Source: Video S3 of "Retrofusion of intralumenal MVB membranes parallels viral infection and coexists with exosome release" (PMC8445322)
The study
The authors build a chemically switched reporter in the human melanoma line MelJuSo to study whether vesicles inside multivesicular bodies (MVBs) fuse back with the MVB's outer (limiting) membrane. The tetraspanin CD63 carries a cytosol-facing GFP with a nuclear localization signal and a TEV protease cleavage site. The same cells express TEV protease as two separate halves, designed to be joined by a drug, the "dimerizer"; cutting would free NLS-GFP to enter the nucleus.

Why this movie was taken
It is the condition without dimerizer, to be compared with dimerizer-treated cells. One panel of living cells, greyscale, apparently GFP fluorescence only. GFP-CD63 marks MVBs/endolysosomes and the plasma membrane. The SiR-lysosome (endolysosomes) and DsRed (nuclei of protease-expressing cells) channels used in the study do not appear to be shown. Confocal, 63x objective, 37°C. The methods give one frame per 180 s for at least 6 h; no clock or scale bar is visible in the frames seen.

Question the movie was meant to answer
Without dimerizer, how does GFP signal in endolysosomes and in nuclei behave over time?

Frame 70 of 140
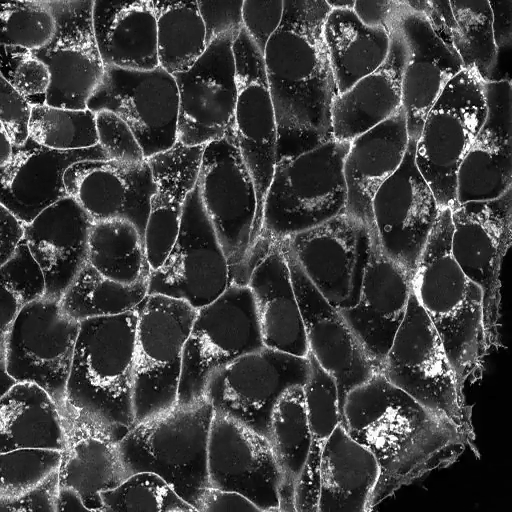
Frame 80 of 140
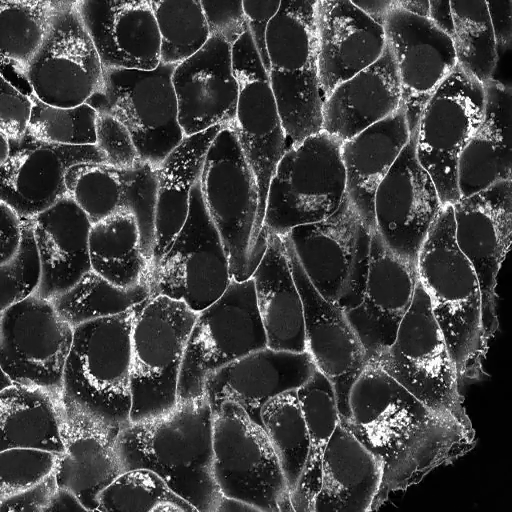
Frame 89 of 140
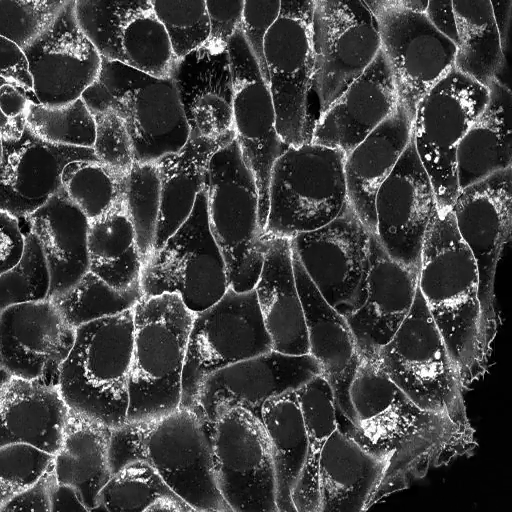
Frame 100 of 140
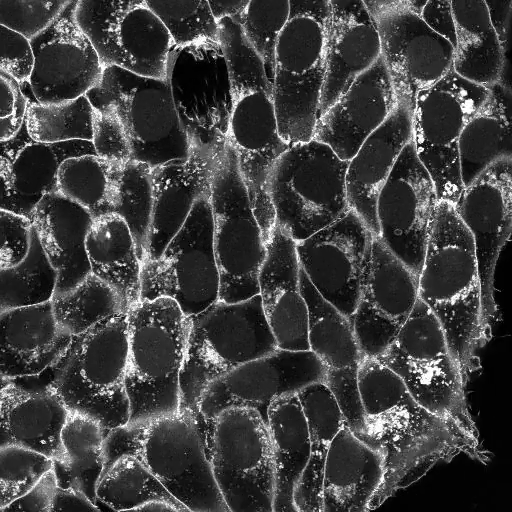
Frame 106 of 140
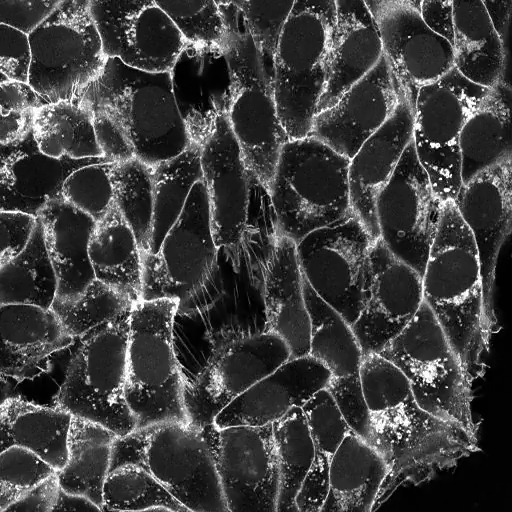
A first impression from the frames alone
One bright CD63 spot with a trailing streak stays over or inside a dark nucleus for about 100 minutes. Seen: by frame 72 one bright punctum lies within this cell's nuclear outline. By frames 84-106 it is the brightest point over a round, sharply outlined dark nucleus, with a faint streak running down from it. It persists while the surrounding vesicles move, and is weaker or gone by about frames 112-120. Ordinary vesicles drifting over a nucleus would usually come and go. Established: late endosomes have been reported inside nuclear-envelope invaginations in some cancer cells, and CD63 endosomes also gather around centrosomes. Inference: this could be an endolysosome held in a nuclear groove, a pericentriolar cluster pressed onto the nucleus, or a ciliary-pocket membrane. A late endosome in an invagination would put its limiting membrane close to nuclear pores, which matters for a reporter that reads nuclear import.

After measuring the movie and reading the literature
A bright vesicle sits in a nuclear notch
In one living melanoma cell a bright CD63-labelled spot stayed over or inside the nuclear outline for about three hours and ended up at the tip of a vesicle-filled notch, probably a known kind of nucleus-endosome contact, while six similar long-lasting spots showed no clear notch.

No nuclear-envelope, centrosome or lysosome channel and no z-sections exist for this cell, so the nature of the structure is inferred from one optical plane.

The spot itself is real. One GFP-CD63 punctum lies inside this nuclear outline in 61 of 61 frames, 48-108, about three hours at the stated 180 s per frame. It moves with the cell, median 1.4 and at most 3.2 pixels per frame. Exchange within a tight cluster cannot be excluded.

A long stay is not special. Seven other long tracks, at six sites in the same movie, hold position as steadily. The reader's premise that vesicles over a nucleus would usually come and go is not a safe guide here.

What sets this cell apart is what happens around the spot. It is round at first, then streaked, reaching 8-14 pixels in many of frames 86-101, while other isolated puncta stay near 3 by 3. At frame 88 a bright line crosses the nucleus through the spot and the left lobe is twice as bright as the right (53 against 26). The spot is joined to the perinuclear cloud in 0 of 21 frames 48-68, but in 23 of 25 frames 84-108. The other sites are joined in none of their frames, or in 3 of 32 and 5 of 36. After frame 109 the cloud replaces the left lobe and absorbs the spot at its edge, so the disappearance is a notch advancing in the plane.

One nucleus in the dimerizer movie shows a vesicle-filled V-shaped cleft with a bright tip at frames 55-59, then a spot and a line across the nucleus. That is a second case of the notch, not of the order of events.

I conclude, at about 65%, that from about frame 84 this vesicle or cluster sat at the tip of a nuclear groove. For the first hour a vesicle above or below the nucleus fits equally well. That the spot made or marked the notch is supported by 1 of 7 sites and not by the mmc2 cell; the cause is untested.

The source paper's four figures, Figure S1 and searched text do not report it. The nearest opened paper shows late endosomes in nuclear indentations, including in melanoma cells; others film them briefly or find nucleus-bound endosomes nearly static. What remains new is one three-hour record.

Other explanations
1. Vesicle above or below an unindented nucleus throughout (about 20%). For: long-lived solitary spots at 6 other sites without a clear notch; no notch here in frames 48-68. Against: later streak, lobe asymmetry and notch at the spot. A mixture (above at first, in the notch later) is quite possible.
2. Pericentriolar cluster with the notch as the ordinary centrosomal hof (about 10% as sole account; also compatible with the claim). For: low mobility, the cloud converges on it. Against: no marker; for much of the movie the main vesicle group is on the opposite side. Untested.
3. Primary cilium or ciliary pocket (about 3%). For: spot plus rod. Against: the rod changes from frame to frame and merges with the cloud. Untested by marker. Not excluded for the solitary spots in other cells.
4. Artefact (about 2%): hot pixel, scan smear or splice. Contradicted by checks.

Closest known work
Nearest: PMC5362417 (passages opened). Rab7+ late endosomes in SUN2+ nuclear envelope invaginations in MSCs, FEMX-I melanoma and MDA-MB-231 cells, from superficial indentations to deep recesses, sometimes with cargo at the tip, without added EVs too; 0.26 CD9-GFP-loaded ones per FEMX-I cell; also seen live. Same: late-endosomal tetraspanin signal in a nuclear indentation in melanoma. Differs: envelope markers and z-sections there; here CD63, another melanoma line, one plane. Left as new: only the roughly 3 h record of one cell.
PMC8363911 (passages opened): Rab7-RFP endosomes filmed in the nucleoplasmic reticulum (SW480, 5 min; FEMX-I, 10 min).
PMC4579783 (passages opened): nuclear-envelope-associated endosomes are largely static; EEA1+, Rab7/Lamp1-negative, toxin cargo. Close to the solitary static spots seen here, though CD63 and EEA1 mark different stages.
PMC12224920 (passages opened): review of spathasomes. PMC10415338 (abstract): Rab7+ endosomes promote invaginations in infected cells. PMC9243388 (abstract): folds versus tubular nucleoplasmic reticulum.

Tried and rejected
- Persistence as the unusual feature: rejected. Isolated-punctum search gave 1786 tracks in mmc4 (8 spanning at least 30 frames) and 1257 in mmc2 (1 at least 30). Retracking 7 of the long mmc4 ones shows equally steady spots over nuclei. The detector is not a rate estimate: its smooth-ring rule missed the target as one long track and some hits are not nuclear.
- Spot predicts notch: tested on the 6 other sites. Connection to the cloud in 0 frames at 4 sites, 3 of 32 at E and 5 of 36 at F; no clear notch centred on a spot by eye. Counts against it. Some sites leave the plane or the movie ends, so follow-up is limited.
- Elongation as specific to this cell: site D also reaches 8 px in 4 of 25 frames and C in 1 of 38, from double or blurred spots.
- Scan smear: rejected.
- mmc5 geometry: inconclusive, no nuclear marker.
- Tracks before frame 48 and after about 109 switch to rim vesicles, not used.
- Distance-to-cytoplasm: floor set by the exclusion disc, not used.

